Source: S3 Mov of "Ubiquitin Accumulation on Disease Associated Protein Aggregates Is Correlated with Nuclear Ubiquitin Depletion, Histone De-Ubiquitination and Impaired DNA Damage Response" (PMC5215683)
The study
The authors express an aggregation-prone polyglutamine protein, the first exon of mutant huntingtin with 91 glutamines (Htt-Q91), in cultured cells, and test how it relates to ubiquitin in the cell and to the DNA damage response.

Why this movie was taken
To follow ubiquitin and Htt-Q91 together in the same living cells. Human U2OS osteosarcoma cells stably expressing YFP-tagged ubiquitin (YFP-Ubi, which shows both free and conjugated ubiquitin) were transiently transfected with Htt-Q91-Cherry, so not every cell need carry it. Two greyscale panels show the same field, one per marker. The caption says left is Htt-Q91-Cherry and right is ubiquitin, but this file is stacked; from the appearance, top is probably YFP-Ubi and bottom Htt-Q91-Cherry (not labelled). One frame every 6 min; the printed clock runs from 0 to 510 min, with zero chosen arbitrarily by the authors. No scale bar is visible.

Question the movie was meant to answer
Does the distribution of Htt-Q91 or of ubiquitin within the cell change over time, and if so where, when, and in what relation to each other?

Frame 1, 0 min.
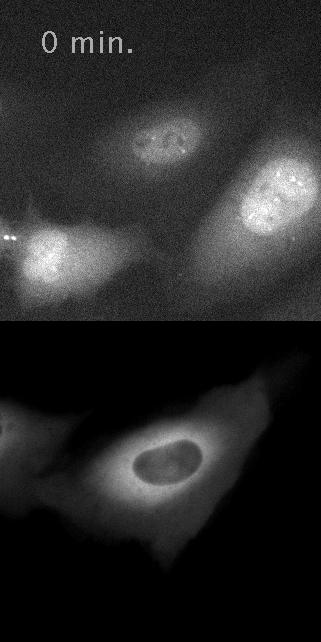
The cells shuttle ubiquitin between a free pool and conjugates: ligases attach it to proteins, deubiquitinases release it, and much nuclear ubiquitin is known to sit on histones H2A and H2B, including at sites of DNA damage. Htt-Q91 carries a polyglutamine tract long enough to self-assemble, so soluble protein can abruptly nucleate an inclusion. The movie asks whether that happens here, and whether ubiquitin is then drawn from its usual places.

At this point the central cell holds Htt-Q91 in a soluble, or at least finely dispersed, state: it fills the cytoplasm smoothly, strongest around the nucleus where the cell is probably thickest, and is largely kept out of the nucleus, with no inclusion visible. Small oligomers would not be resolved. The same cell keeps YFP-Ubi concentrated in its nucleus, with a few small foci (conjugates at damage sites or nuclear bodies are possibilities) and darker areas that are probably nucleoli. Its two brighter YFP-Ubi neighbours show no detectable Htt-Q91 yet have the same nuclear enrichment, and the right-hand one has similar foci, so this pattern does not require Htt-Q91; they can serve as internal controls. A second Htt-Q91 cell is cut off at the left edge. Two intense ubiquitin spots beside the lower-left cell lack matching Htt-Q91 and remain unexplained.

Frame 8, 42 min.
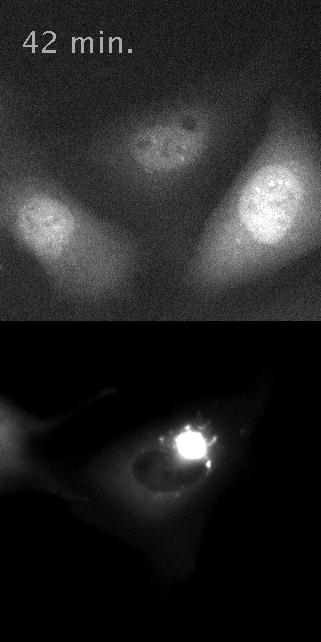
Htt-Q91 in the central cell crosses from soluble to aggregated, as a nucleation-limited reaction would predict: after a quiet lag, one cytoplasmic focus appears against the nuclear envelope at 30 min, enlarges by 36 min, and by 42 min is a large inclusion with short projections and small satellites. The dispersed cytoplasmic pool falls steeply in the last 6 min, while the Htt-Q91 cell at the left edge stays diffuse and similarly bright, so the loss is not just display scaling. Probably the seed's surface captures diffusing monomers or small oligomers; no visible aggregates travelled inward first, which argues against simple aggresome-style delivery, though 6-min sampling could miss it.

Ubiquitin does not follow in bulk. YFP-Ubi shows a dark hole where the inclusion sits, without a clear bright rim, so the core probably packs too densely to admit it and is not heavily ubiquitinated at this stage. The nucleus still holds its YFP-Ubi, with no obvious drain so far.

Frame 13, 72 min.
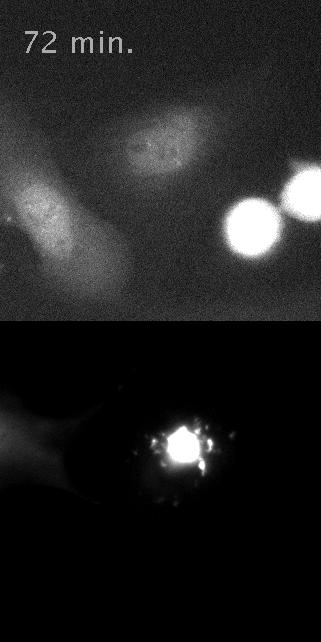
The central cell has now moved nearly all its visible Htt-Q91 into the inclusion and its satellites: the dispersed pool is almost gone by 48 min, and later remodelling is slight, as expected once soluble protein runs low. The left-edge Htt-Q91 cell remains diffuse, so nucleation happens independently in each cell.

Ubiquitin is beginning to follow. The YFP-Ubi hole at the inclusion persists at 48 min, fades around 54 and is replaced by hazy signal from about 60 min, roughly half an hour after the first focus. Ubiquitin or ubiquitinated proteins are probably gathering on the inclusion's surface, although a focus change or movement of the nucleus could also fill the hole. The nucleus still keeps YFP-Ubi and foci.

The right-hand neighbour, without detectable Htt-Q91, divides: it retracts and rounds by 60 min, elongates at 66 and has cleaved into two by 72. Its YFP-Ubi surge probably reflects mostly thickening, and saturation hides any mitotic redistribution of ubiquitin.

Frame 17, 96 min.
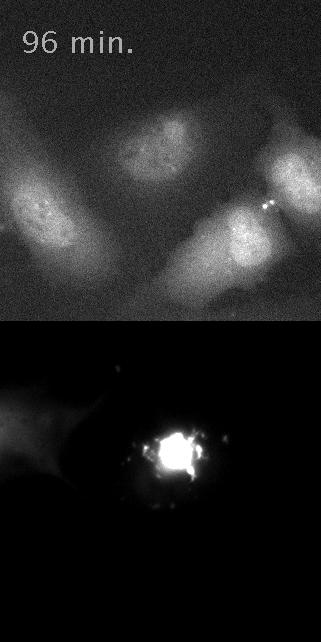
Ubiquitin is now concentrating at the Htt-Q91 inclusion. From about 78-84 min a rounded YFP-Ubi patch emerges at the inclusion's position, and by 96 min it is brighter than the adjoining nucleus. This strengthens the earlier reading that ubiquitin follows aggregation with a lag, probably by joining the surface as free ubiquitin or conjugates; the earlier dark hole argues against Cherry bleed-through. The nucleus is not visibly drained. Htt-Q91 itself changes little, its satellites still crowding the core, and the left-edge cell stays diffuse.

The dividing neighbour leaves mitosis: its daughters flatten from 78 min, and nuclei enriched in YFP-Ubi are discernible by 84. H2A is known to lose ubiquitin on entry into mitosis (PMC2373781), yet in this study's control movie YFP-Ubi stays on the chromosomes through metaphase and anaphase, so the daughters probably inherit much of it with their chromatin, and nuclear import or renewed conjugation could add to it. Between the daughters, paired YFP-Ubi spots persist at the probable midbody; dividing control cells show the same pair on their bridges. The unexplained spots beside the lower-left cell were therefore perhaps a midbody or its remnant.

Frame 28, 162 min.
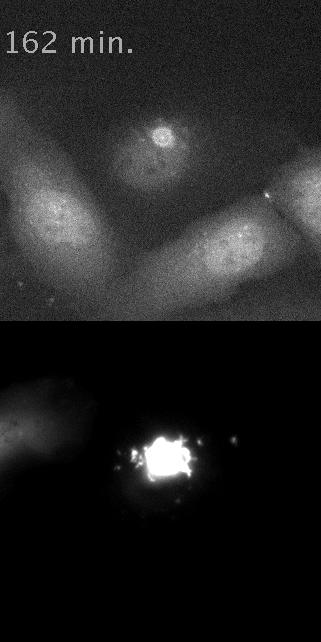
The Htt-Q91 inclusion is now a strong site of ubiquitin accumulation, long after the bulk of Htt-Q91 collapsed into it. YFP-Ubi sharpens there from a patch into a bright rim around a dimmer, grainy centre, evident by 120 min and intense by 132-162, and its total at the inclusion rises by more than half from 96. A dense core that leaves an accessible shell would explain the rim; however, in Neuro-2A cells GFP-ubiquitin forms such a ring while endogenous and dye-labelled ubiquitin also enter the core (PMC5780509), so the bulky tag may contribute. The ring is narrower than the saturated Htt-Q91 signal, and the satellites show no comparably strong ubiquitin.

Htt-Q91 is still arriving: the saturated inclusion grows by about a third and a small detached body brightens. Newly made protein is probably captured as it appears, though Cherry maturation could add brightness. The left-edge cell keeps its Htt-Q91 diffuse.

The central nucleus loses about a sixth of its YFP-Ubi since 96 min while the cell's total barely changes, a first sign of redistribution. The lower-left neighbour's nucleus stays equally bright, so bleaching is unlikely; the lower daughter's dims as it flattens.

The daughters' paired midbody spots give way to a spot on a thin bridge at 108 min, then one persistent spot; abscission itself is not resolved.

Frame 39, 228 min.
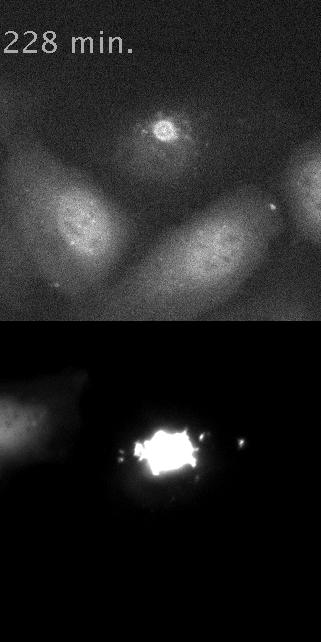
The central cell is shifting its ubiquitin balance from nucleus to inclusion. Its nuclear YFP-Ubi falls by another fifth and the nucleus barely stands out at 228 min, while the lower-left neighbour's nucleus stays equally bright and the central cell's total YFP-Ubi drops only slightly. That makes bleaching, cell flattening or a fall in total ubiquitin insufficient on their own, and favours redistribution. Free ubiquitin is known to be scarce and fed by release from histones and other conjugates (PMC1613237), and in this study's proteasome-inhibitor movie nuclear YFP-Ubi is likewise lost within an hour. Probably nuclear ubiquitin re-equilibrates through the free pool and is retained at the inclusion; its path is not visible, and leakage through a damaged nuclear envelope is an alternative.

The ubiquitin shell gains about a fifth and levels off from about 204 min, suggesting that accessible sites are nearing steady occupancy. Htt-Q91 does not level off: the saturated inclusion enlarges further and the detached body about doubles in brightness, probably by capturing new protein. Small YFP-Ubi puncta become clearer beside the shell near Htt-Q91 satellites, so some satellites probably recruit ubiquitin weakly.

The left-edge cell's Htt-Q91 brightens yet stays diffuse. The daughters draw apart with the probable midbody at the lower daughter's edge, which does not show whether abscission is complete.

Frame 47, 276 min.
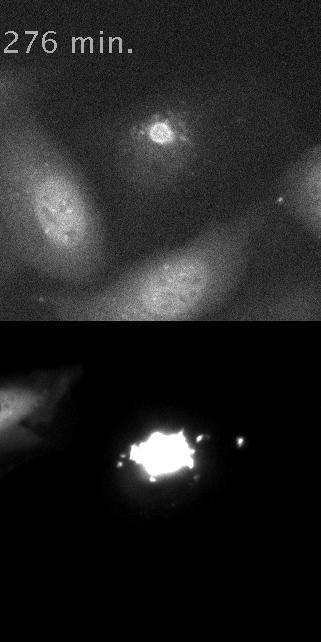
The central cell now holds its main ubiquitin shell in a near-steady state. The YFP-Ubi ring keeps its size and grainy centre, while the nucleus loses most of the little contrast it had left and is only a faint haze without distinct foci. The neighbours' nuclei stay bright with sharp foci, especially the lower-left cell's, so the loss is specific to the central cell and bleaching does not explain it. The small puncta around the shell meanwhile become brighter and more numerous, so part of the ubiquitin is probably moving to satellites, while a slight fall in the cell's total accounts for some of the rest.

Htt-Q91 and ubiquitin now part company: the saturated inclusion still enlarges by about a tenth and the detached body brightens to saturation although the shell is level. No dispersed pool is visible, so new Htt-Q91 is probably captured almost as fast as it is made.

The left-edge cell reshapes and stays diffuse although its Htt-Q91 approaches the level the central cell held before nucleating, so amount alone does not set the moment of nucleation.

The lower daughter crawls away but trails a tapering tail to the probable midbody, and its sister also points toward it, so a thin bridge may persist.

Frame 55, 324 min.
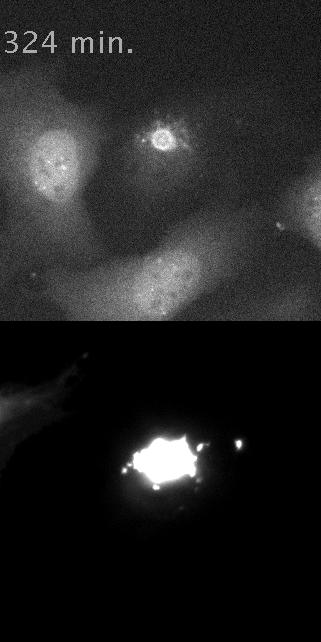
The central cell keeps its ubiquitin in the late, inclusion-centred state. The YFP-Ubi shell persists at similar size and total, with a dimmer interior around a small central spot, and the nearby puncta remain. A retained or a continually replaced surface pool would look the same here; in Neuro-2A cells GFP-ubiquitin rings were found to be irreversibly held, unlike dye-labelled ubiquitin, which exchanges freely (PMC5780509), so the persistence may partly reflect the tag. The nucleus is barely detectable and does not recover. The lower-left neighbour keeps a bright nucleus with distinct foci even as it migrates and its nucleus rounds, so changing shape need not erase that pattern.

Htt-Q91 barely changes its arrangement but its saturated area and surrounding glow still rise slightly, as expected if a trickle of newly made protein keeps joining a settled assembly.

The left-edge cell's visible Htt-Q91 falls from about 276 min, leaving a dim, thin extension. The bright cell body is probably sliding out of the field, but depletion by an inclusion beyond the edge cannot be excluded.

The lower daughter's tail withdraws from the probable midbody, which stays near its sister. This makes completed abscission more likely, though an unseen thread could remain.

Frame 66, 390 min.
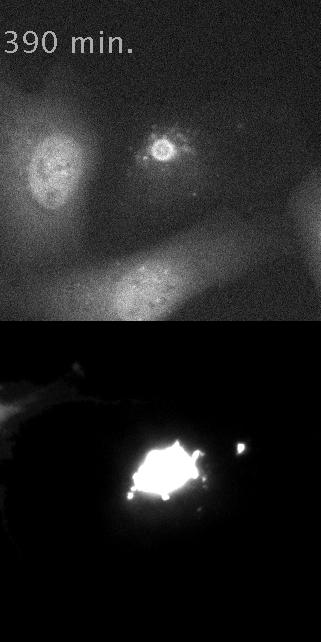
The central cell keeps ubiquitin in its late arrangement while its Htt-Q91 assembly still gains material. Nothing suggests clearance: the saturated inclusion enlarges by roughly a tenth and its glow strengthens, probably through capture of newly made Htt-Q91. The inclusion and its satellites tilt gradually together, with most neighbour relations kept, probably because they are held in a shared cytoplasmic mesh or pushed by the cell's reshaping. The YFP-Ubi shell keeps its size and dim interior without growing alongside, and the nucleus remains almost undetectable.

Ubiquitin therefore does not scale with Htt-Q91. The bright detached Htt-Q91 body has only a faint YFP-Ubi counterpart, whereas by 378-390 min a ubiquitin spot appears at a much dimmer satellite. Surface access or age may matter more than mass, although focus could contribute.

Neighbouring nuclei stay rich in YFP-Ubi, but the left one's brightest foci soften, so loss of foci alone is not specific to the central cell. The probable midbody remnant moves with the right-hand daughter until both are leaving the field, while its sister migrates separately, further supporting abscission.

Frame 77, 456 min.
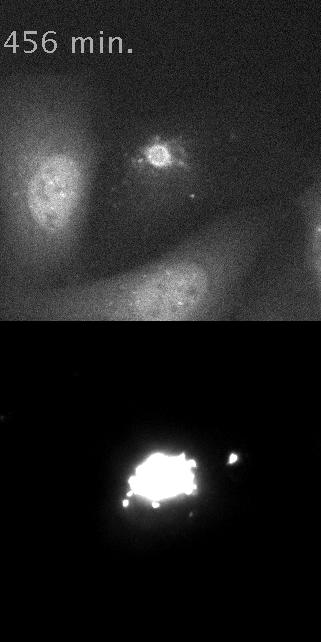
The central cell still keeps its ubiquitin at the inclusion, while the Htt-Q91 assembly draws together slightly. The detached body comes nearer the main mass, and a hooked satellite closes in against it from about 432 min; small neighbouring ones are no longer separable by 456. They may have fused or simply been packed together by the cytoplasm, or turned in front of one another, and growing glare hides which. The YFP-Ubi shell does not grow with this, and the nucleus does not recover. The dim satellite keeps its ubiquitin spot while the brighter detached body stays nearly ubiquitin-poor, so their difference is not momentary focus.

The left-edge cell's extension loses nearly all its diffuse Htt-Q91 between about 396 and 420 min, while its outline at first stays put and its small spot remains. The earlier loss fitted a cell body sliding out of view; this fading in place, while the central satellites hold their brightness, fits depletion by an inclusion beyond the field better, more slowly than the roughly 12 min collapse in the central cell, although no such inclusion is visible.

Neighbouring nuclei remain YFP-Ubi-rich with foci as their cells move.

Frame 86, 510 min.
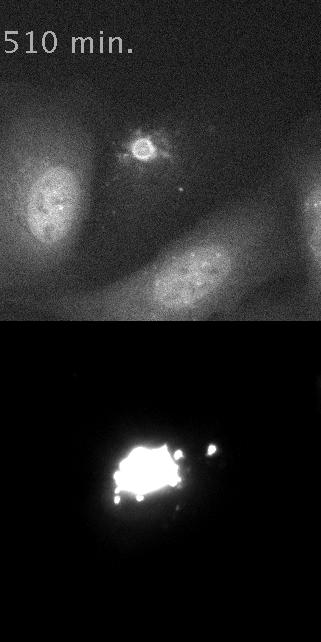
The central cell ends the movie with ubiquitin still held as a shell on a persistent Htt-Q91 assembly. The YFP-Ubi ring keeps its size, with a dimmer interior around a small central spot that has changed little for hours. Its nucleus never recovers, while both neighbours keep bright nuclei with foci as they move. The dim satellite retains its ubiquitin spot and the brighter detached body stays ubiquitin-poor.

A nub on the inclusion's edge begins to stand out at 504 min and is separated by a gap at 510. I raised fusion as a possibility for packed satellites; this piece at least seems to have been only touching or overlapping, loosely enough for cytoplasmic movement to part it.

Faint diffuse Htt-Q91 enters at the right edge from about 474 min and is nearly gone again by 510, probably another expressing cell reaching in and withdrawing. Overall, most Htt-Q91 aggregated within about 20 minutes and more kept joining for hours; the ubiquitin shell built up over about two hours and then held; nuclear YFP-Ubi faded partly alongside it and mostly afterwards, with the cell's total down only about a fifth by the end. This suggests sequestration, but one cell cannot prove it.

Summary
Ubiquitin cycles between a free pool and conjugates, many of them nuclear, while Htt-Q91 can stay soluble until an aggregate nucleates. At 0 min the central cell keeps Htt-Q91 diffuse in its cytoplasm and YFP-Ubi enriched in its nucleus, with foci. A juxtanuclear Htt-Q91 focus appears at 30 min, and by 48 min the visible soluble pool is almost gone, probably captured by the growing aggregate. From about 78 min to the end the assembly goes on brightening and enlarging more slowly, probably by capturing newly made protein. YFP-Ubi is at first excluded, leaving a dark hole. It gathers there from about 60-84 min, outshines the adjoining nucleus by 96, forms a rim around a dimmer, grainy centre by 120-162 and levels off from about 204. The nucleus dims by 162, barely stands out by 228 and does not recover by 510. Neighbours without detectable Htt-Q91 keep YFP-Ubi-rich nuclei; one divides at about 60-72 min. This suggests that ubiquitin re-equilibrates from nuclear conjugates through the scarce free pool (PMC1613237) and is retained at the inclusion.

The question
Both distributions change, and the movie shows this clearly for one cell. Htt-Q91 goes first, from diffuse cytoplasm to a juxtanuclear inclusion (0, 30-48 min). Ubiquitin follows, from an excluded zone (42-48) to a patch (96) and then a shell (120-204). Nuclear YFP-Ubi begins to fall while the shell builds (by 120-162), loses most after about 190 and is down to roughly 40% by 300. The movie only partly answers whether the inclusion takes the nuclear ubiquitin. The lower-left neighbour's nucleus stays bright, so bleaching is not the cause, and the central cell's total YFP-Ubi stays nearly constant to 162 min and falls only about a fifth by 510, so most of the early change is redistribution. Transfer was not traced, and leakage through a damaged nuclear envelope could contribute. YFP-Ubi cannot separate free ubiquitin from conjugates, the ring shape may partly reflect the bulky tag (PMC5780509), and DNA damage signalling was not imaged.

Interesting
1. Ubiquitin does not scale with Htt-Q91: the shell levels off near 204 min while Htt-Q91 keeps accumulating, and at 378-510 min a dim satellite has a ubiquitin spot while a brighter detached body is nearly ubiquitin-poor. Aggregates may differ in accessible surface, age or ligase recruitment. Fairly sure of the pattern, unsure of the cause. Test with unsaturated z-stacks, antibody staining for endogenous, linkage-specific ubiquitin and electron microscopy.

2. Nucleation timing differs between cells: the left-edge cell stays diffuse for hours, at up to nearly the level the central cell had before nucleating, then its visible extension fades in place at 396-420 min, possibly into an inclusion outside the field. Chance or chaperone levels could set the delay. Fairly sure of the long lag, unsure of the outcome. Test by timing many whole cells against expression and altering Hsp70/DNAJB levels.

3. Ubiquitin marks the dividing neighbour's probable midbody, as in this study's control divisions, and one daughter apparently keeps the remnant until it leaves the field. Ubiquitin may support abscission or mark the remnant for disposal. Fairly sure, without a midbody marker. Test with MKLP1 or CEP55 and autophagy inhibition.

